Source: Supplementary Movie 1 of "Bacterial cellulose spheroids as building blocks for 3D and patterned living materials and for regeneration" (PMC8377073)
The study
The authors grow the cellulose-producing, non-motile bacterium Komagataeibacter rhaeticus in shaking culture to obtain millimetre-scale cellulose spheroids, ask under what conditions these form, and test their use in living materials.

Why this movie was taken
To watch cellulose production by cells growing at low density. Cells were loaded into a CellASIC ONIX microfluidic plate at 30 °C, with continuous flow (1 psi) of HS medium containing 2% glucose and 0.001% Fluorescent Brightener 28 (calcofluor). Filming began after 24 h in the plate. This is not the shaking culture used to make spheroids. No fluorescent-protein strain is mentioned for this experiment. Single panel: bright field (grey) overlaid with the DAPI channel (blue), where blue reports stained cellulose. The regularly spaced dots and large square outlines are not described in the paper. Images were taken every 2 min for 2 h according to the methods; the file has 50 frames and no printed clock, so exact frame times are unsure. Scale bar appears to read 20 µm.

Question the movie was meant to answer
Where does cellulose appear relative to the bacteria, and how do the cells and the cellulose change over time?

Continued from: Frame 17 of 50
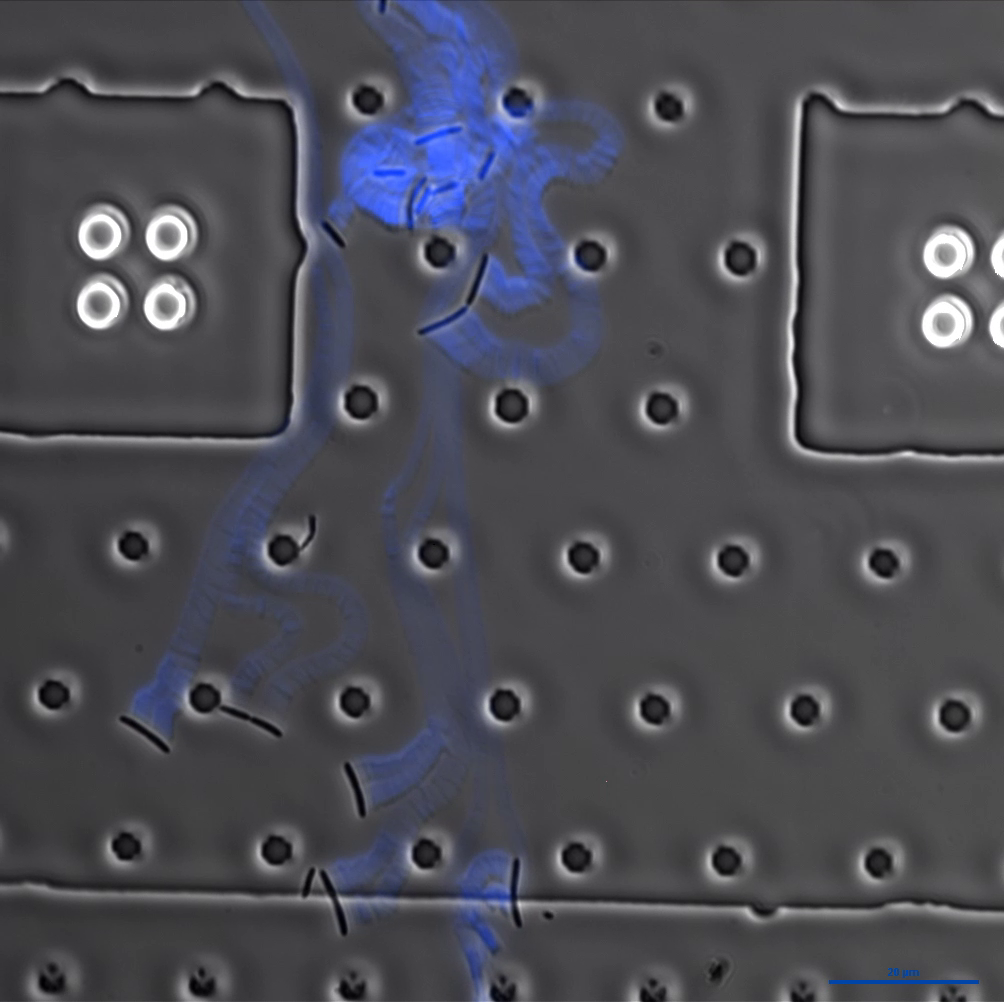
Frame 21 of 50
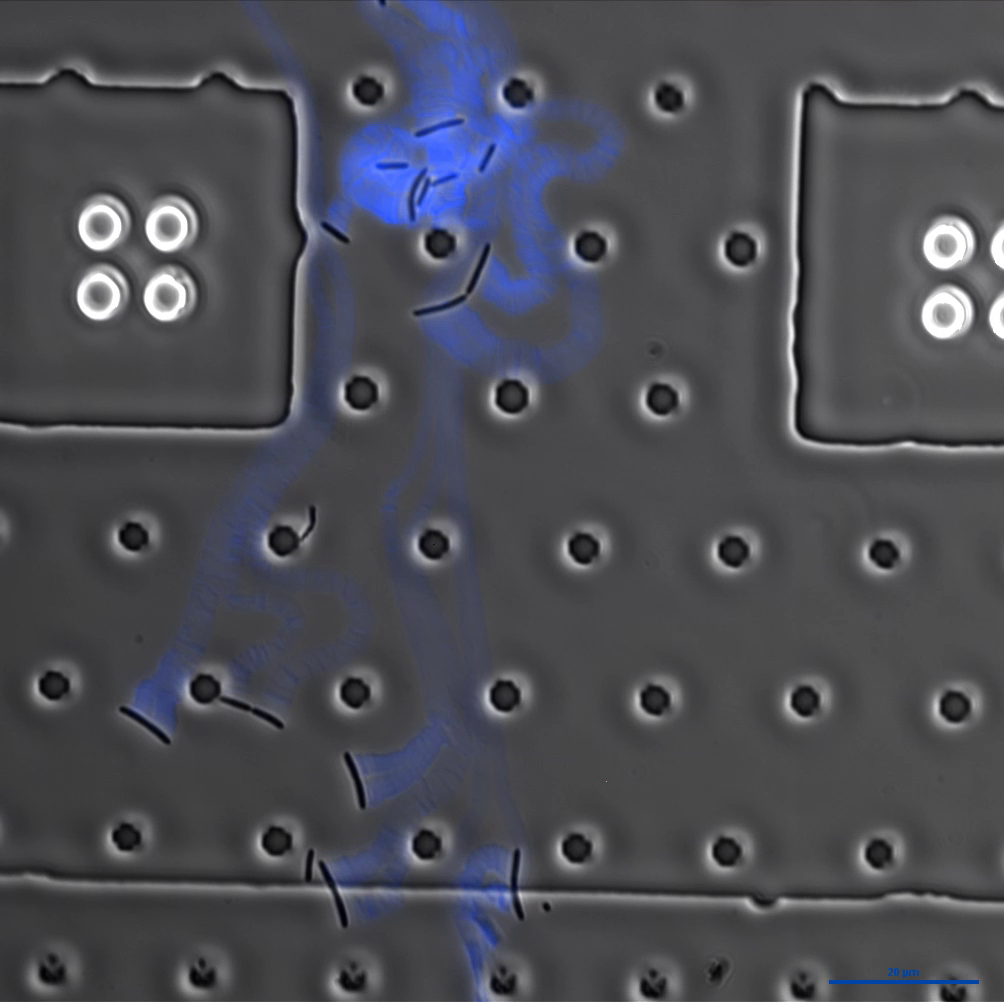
The lower sister of the end-to-end pair keeps being levered against the flow, as expected if cellulose builds up on its flank. Relative to the posts, its free end moved progressively about 1.5 µm, mostly upstream and away from its loop, pivoting the cell by roughly 10°. Its partner barely moved and the bend between them sharpened, which makes a shove from the partner or simple straightening of the joint less likely. The stain image stayed put while the posts shifted, so the wider gap to the loop cannot be read as new or lost cellulose.

The outermost rod turned another 10–15° over several small steps, its wall-side end moving over 1 µm downstream. It now lies more nearly across the flow, which supports drag on a tethered cell, though uneven export could contribute.

The captured rod tilted again and shifted slightly upstream, so it is probably rocking on a loose contact. Most band-ending cells stayed anchored but kept adding cellulose: behind the notched pair beside the leftmost band, marks on both strands slid about 1.5 µm back from the cells, one strand per sister.

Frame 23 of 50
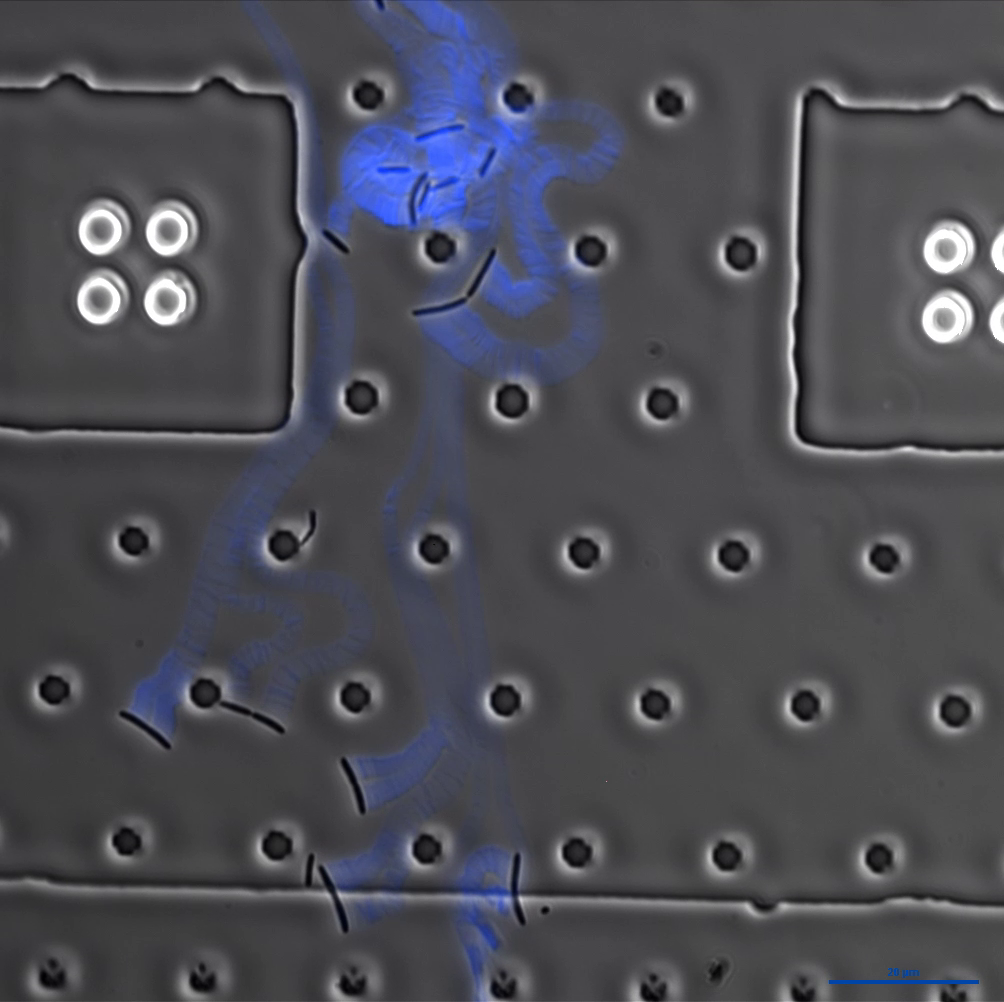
The joined sisters beside the loop are now turning as one unit. The lower sister's free end moved another 0.6 µm or so upstream, away from its loop, more slowly than before. This time the upper sister moved too: its free end swung about 0.8 µm away from the nearby post and toward its own cellulose, mostly in the second step. Extrusion from the upper cell's cellulose-bearing flank should push it the other way, so it is more likely being levered through the shared end by its sister, with flow or slack in its ribbon as alternatives. The bend stopped sharpening, if anything opening slightly, so the earlier view of a nearly fixed partner no longer holds.

One band-ending cell farther downstream swung its upstream end roughly 0.5 µm away from its cellulose, a small step that suits uneven flank output. The outermost rod turned, then partly swung back while slipping about 0.5 µm downstream, which looks like rocking on a flexible tether. The other band-ending cells held still.

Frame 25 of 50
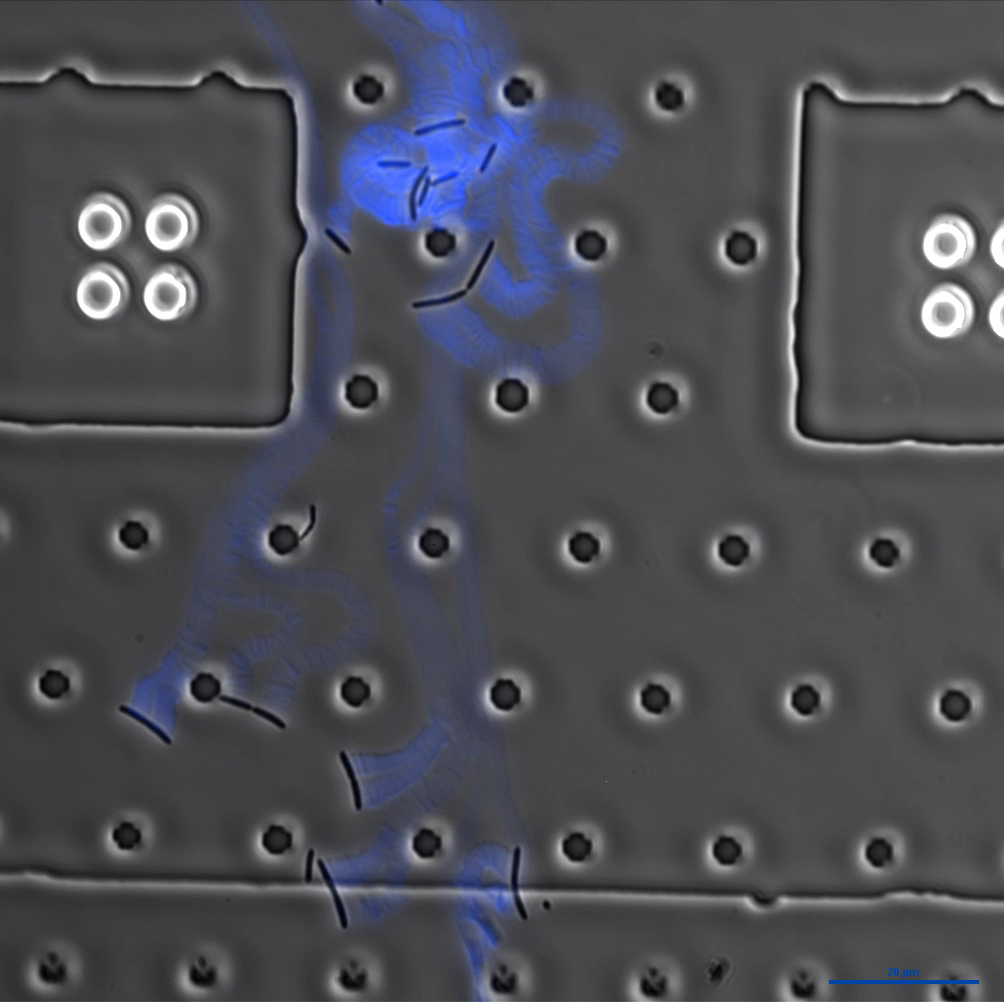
Cellulose output probably continues at three places. The pair beside the loop has stopped pivoting and now moves almost as one body: both sisters edged roughly 0.3–0.4 µm upstream relative to the posts, and the bend between them barely changed. A shift against the flow suits cellulose pushing the lower sister's flank and carrying her partner with her, but it is near the measurement limit.

A cell ending a curved band farther downstream moved broadside in the second step. Its downstream end swung about 0.6 µm away from its cellulose and its upstream end moved less. Because this movement runs mainly across the flow, flank extrusion, uneven along the cell, explains it better than drag.

The outermost rod slid about 0.7 µm downstream, mostly in the first step, without turning. The strip behind it still reaches its flank, and the part laid down earlier kept its place, so new cellulose paid out at the cell, perhaps under drag, explains this better than a stretching tether. Other band-ending cells and the captured rod held still.

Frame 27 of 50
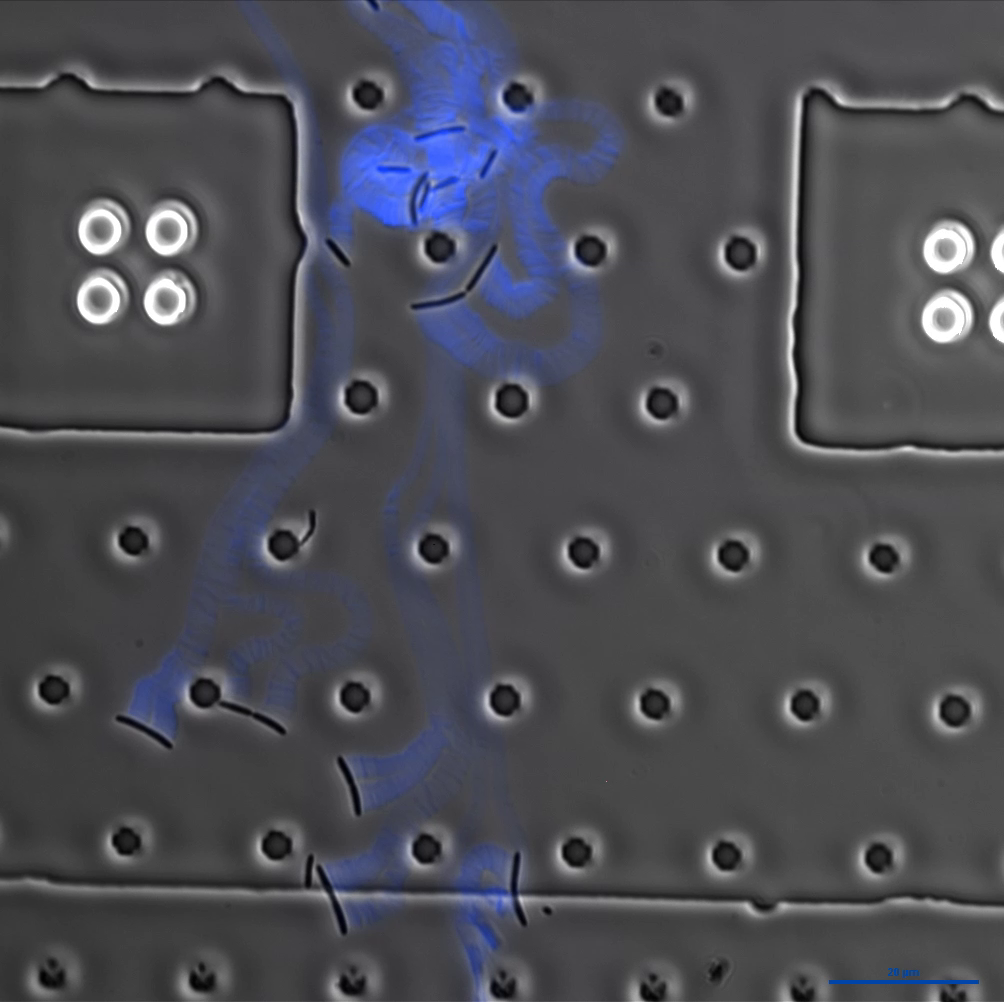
Flank output from several cells probably continues unevenly, while drag still moves the loosely tethered one. The clearest new movement is in the cell ending the leftmost band. Relative to the posts it pivoted about 6–7°, mostly in the first step, as its outer end swung roughly 0.7 µm away from its cellulose while its inner end stayed nearly put. More cellulose leaving one part of the flank would do this, but here "away from the cellulose" is also partly downstream, so a ribbon yielding to drag remains possible.

The joined sisters crept another 0.5 µm or less upstream, with the bend little changed. Repetition of the previous small shift makes measurement error less likely and supports cellulose pushing the pair against the flow.

The outermost rod slid about 0.5 µm downstream, then its downstream end swung a little further, leaving it slightly less broadside. This suits rocking on a flexible tether rather than steady alignment across the flow. Most other band-ending cells held still.

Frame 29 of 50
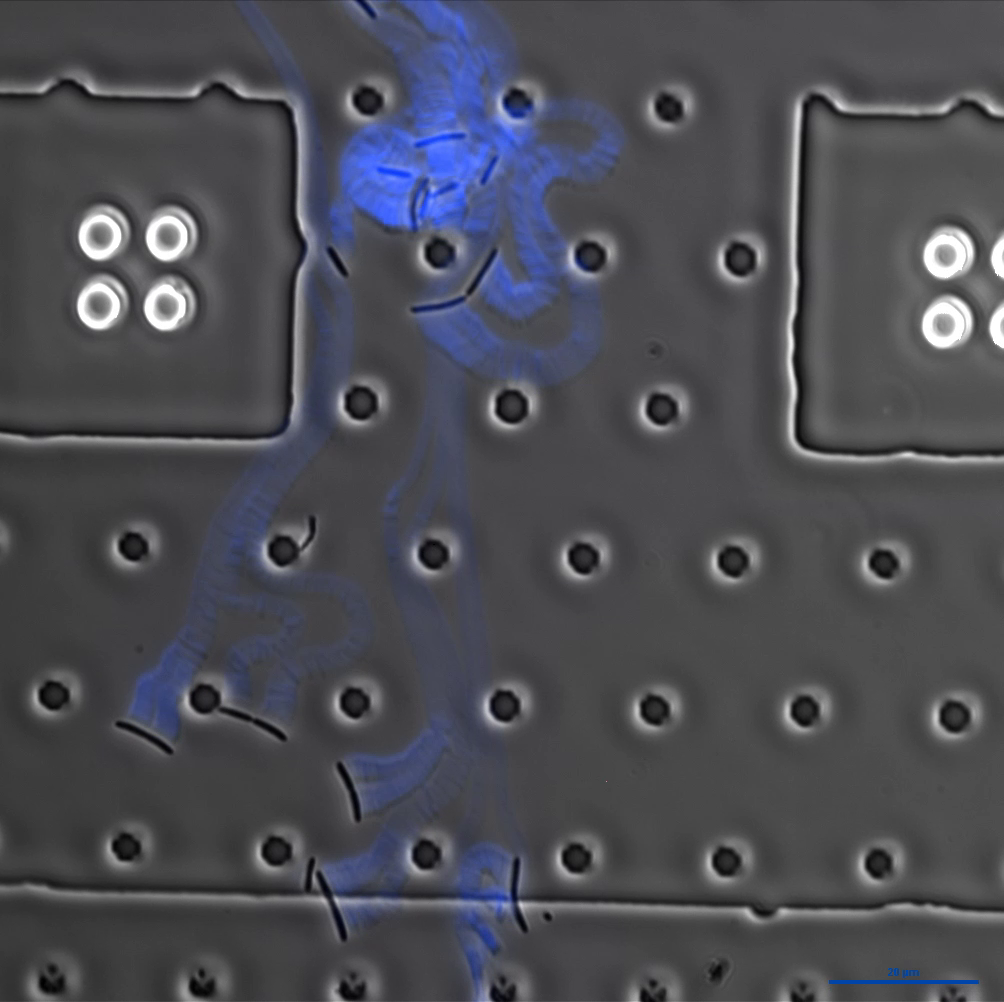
Cells embedded in the dense mass keep being turned by the cellulose around them. The one at its wall-facing side, which has rotated slowly in the same sense since filming began, swung another 10° or so, mostly in the first step: its outer end moved roughly 0.7 µm upstream relative to the posts while its inner end stayed nearly fixed. A cell embedded in older cellulose is poorly placed to be dragged, and flow would push that end the other way. It is more likely levered by cellulose from its own flank or a neighbour's, or by tightly packed folds shifting, though these cannot be separated here.

The outermost rod continued about 0.5 µm downstream and turned another 5–10° away from broadside, again mainly in the first step. A flexible, lengthening ribbon under drag still fits, but steady alignment across the flow does not.

The joined sisters crept at most 0.3 µm upstream at the free end, too little to show that output continues. The leftmost cell did not repeat its earlier pivot, and the other band-ending cells held still. The sharper cross-bands again reflect focus.

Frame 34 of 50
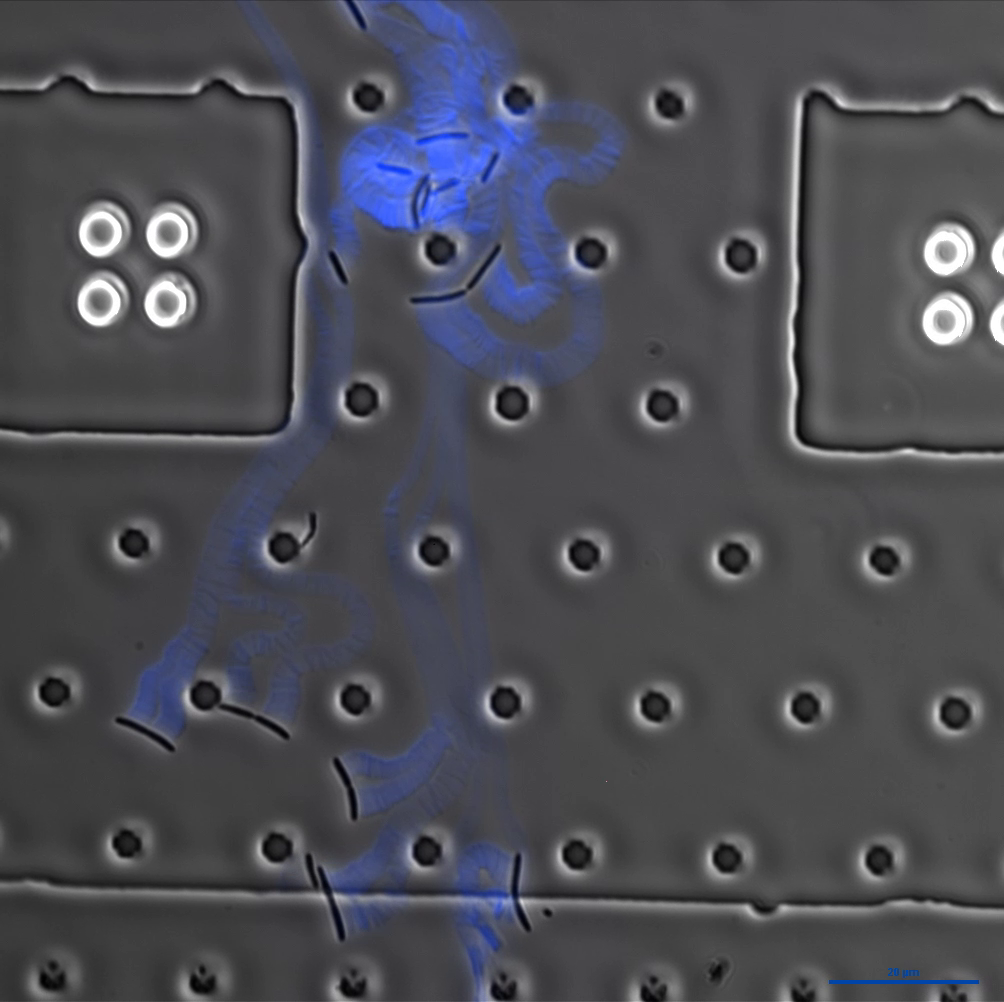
The captured rod has begun to show cellulose of its own, and a dividing cell is splitting its band. A faint stained patch now extends from the captured rod's outer flank, where none was visible earlier, so this rod probably spins a new ribbon. It swung roughly 20°, mostly in one step, until nearly parallel with its neighbour; drag on that ribbon, as well as weak contact, could turn it.

The cell ending a curved band farther downstream moved broadside, about 0.6 µm away from its cellulose at both ends, as even flank output would do. It is now notched at midcell, and a gap has opened down the middle of its band, so the two forming daughters probably spin separate strands.

The lower loop sister's free end rose about 0.8 µm upstream, away from its loop, while the shared end followed by about half as much. Gradual movement against the flow favours a push from cellulose over drag. At the upstream edge of the view, a partly visible cell slid about 2 µm downstream and away from neighbouring cellulose, so drag and extrusion cannot be separated.

The outermost rod slipped another 1 µm or so downstream and turned about 6° closer to the flow axis while its strip lengthened behind it. The other band-ending cells held still.

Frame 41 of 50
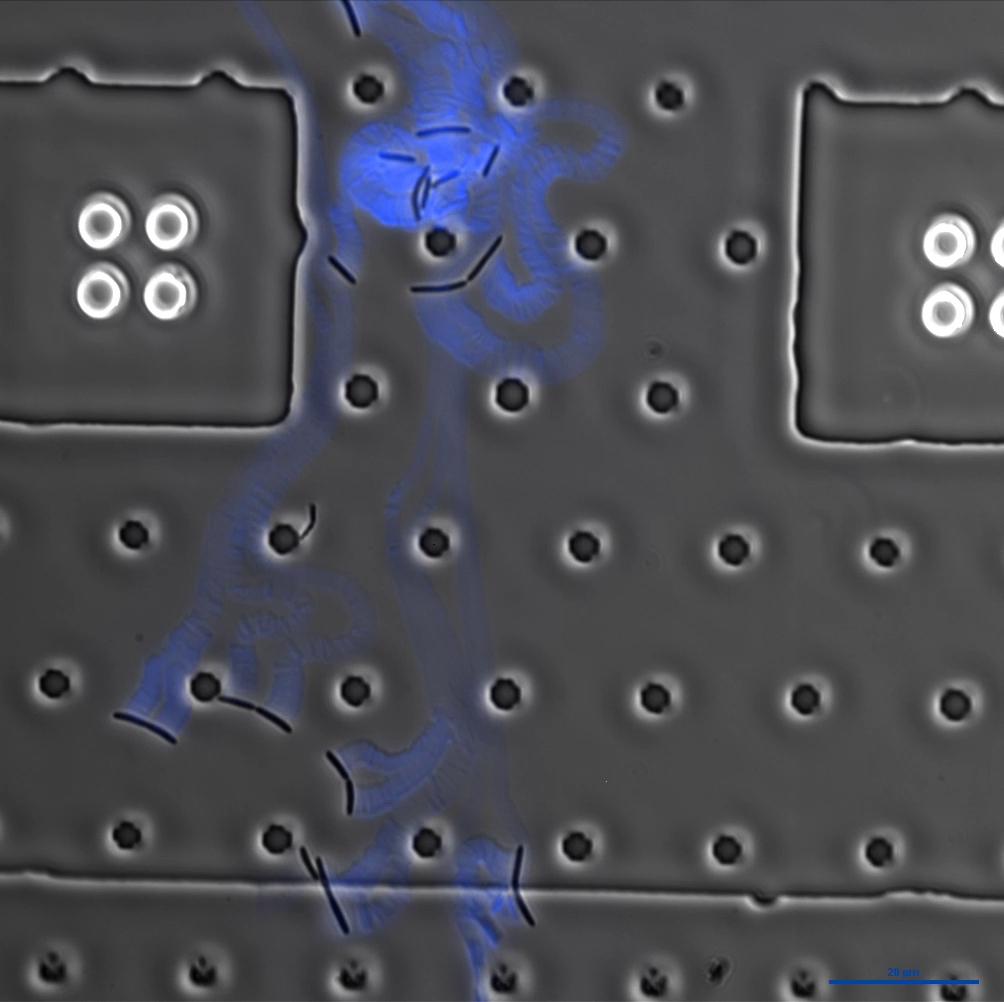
Ribbons are forking where cells divide. The pair ending the curved band moved 0.5 µm or more away from its cellulose, its upstream end swinging farthest, nearly 1 µm, and the gap in its band opened as the upstream strand bowed outward. One strand per daughter, with export interrupted at midcell, would explain this. In the band-ending pair at the downstream edge, both free ends swung about 0.5 µm away from its cellulose while the joint stayed put. Both bends sharpened by several degrees, leaving each joint closest to the cellulose, as in the sisters beside the loop; perhaps young poles export less, or the joint is held more firmly.

Behind the anchored pair beside the leftmost band, marks on both strands slid back another 1–2 µm, so its output continues without moving it. The loop sisters hardly moved, so their upstream push has paused or met resistance.

The outermost rod slid about 1.5 µm downstream and turned roughly 20° back toward broadside. The strip behind it lengthened while its older part stayed fixed, so the rod is paying out cellulose, probably helped by drag. The captured rod's faint ribbon also lengthened. The partly visible upstream cell slid about another 2 µm downstream.

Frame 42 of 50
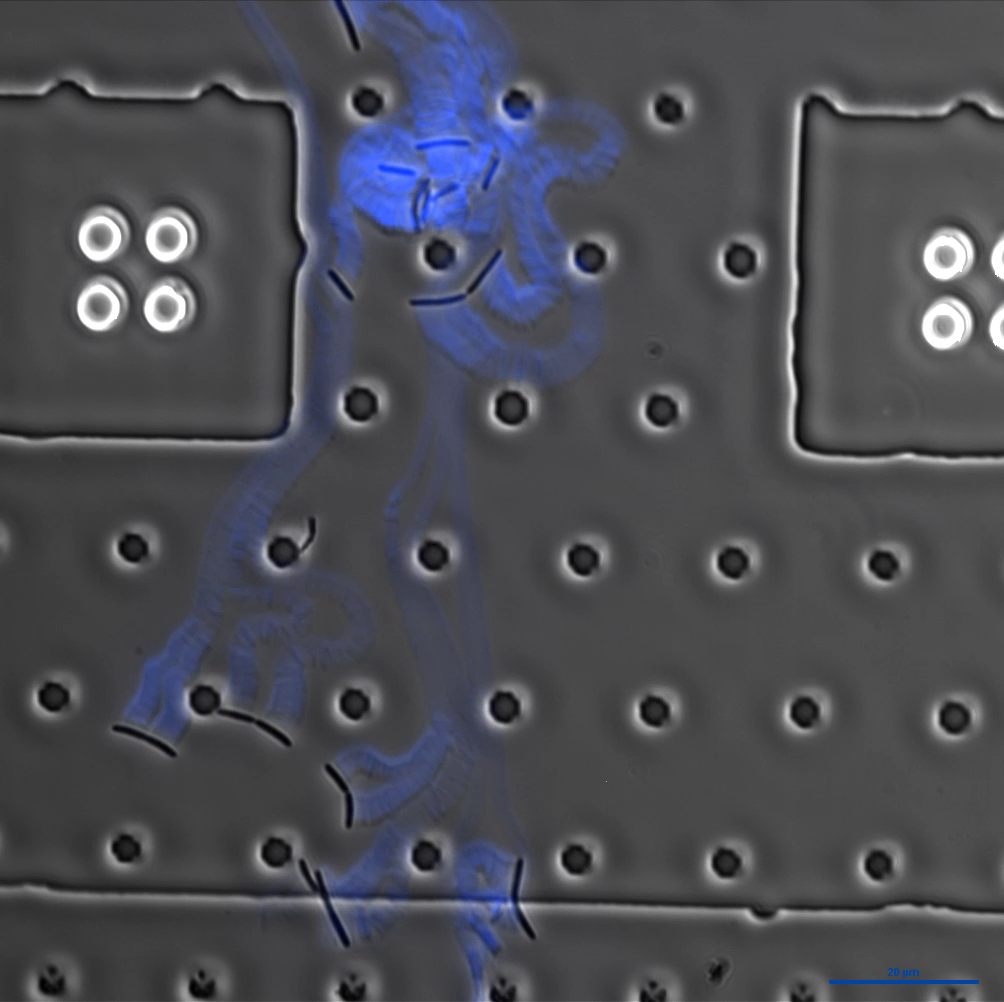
The cellulose-anchored cells are essentially at rest over this single step. Relative to the posts, both the joined sisters beside the loop and the pair ending the curved band held their positions and bends. Any cellulose they added was too little to move them detectably, so the sharpened bends noted earlier have neither advanced nor sprung back. The cells in the dense mass and the captured rod also stayed put. The partly visible upstream cell did not resume its slide; more of it shows only because the field shifted.

The loosely tethered outermost rod is the one possible exception. Its downstream end moved about 0.5 µm downstream while its other end stayed nearly fixed, turning the cell roughly 5° back toward the flow axis. This is near the measurement limit and opposite to its previous turn, so it suits rocking on a flexible tether better than steady, uneven export.

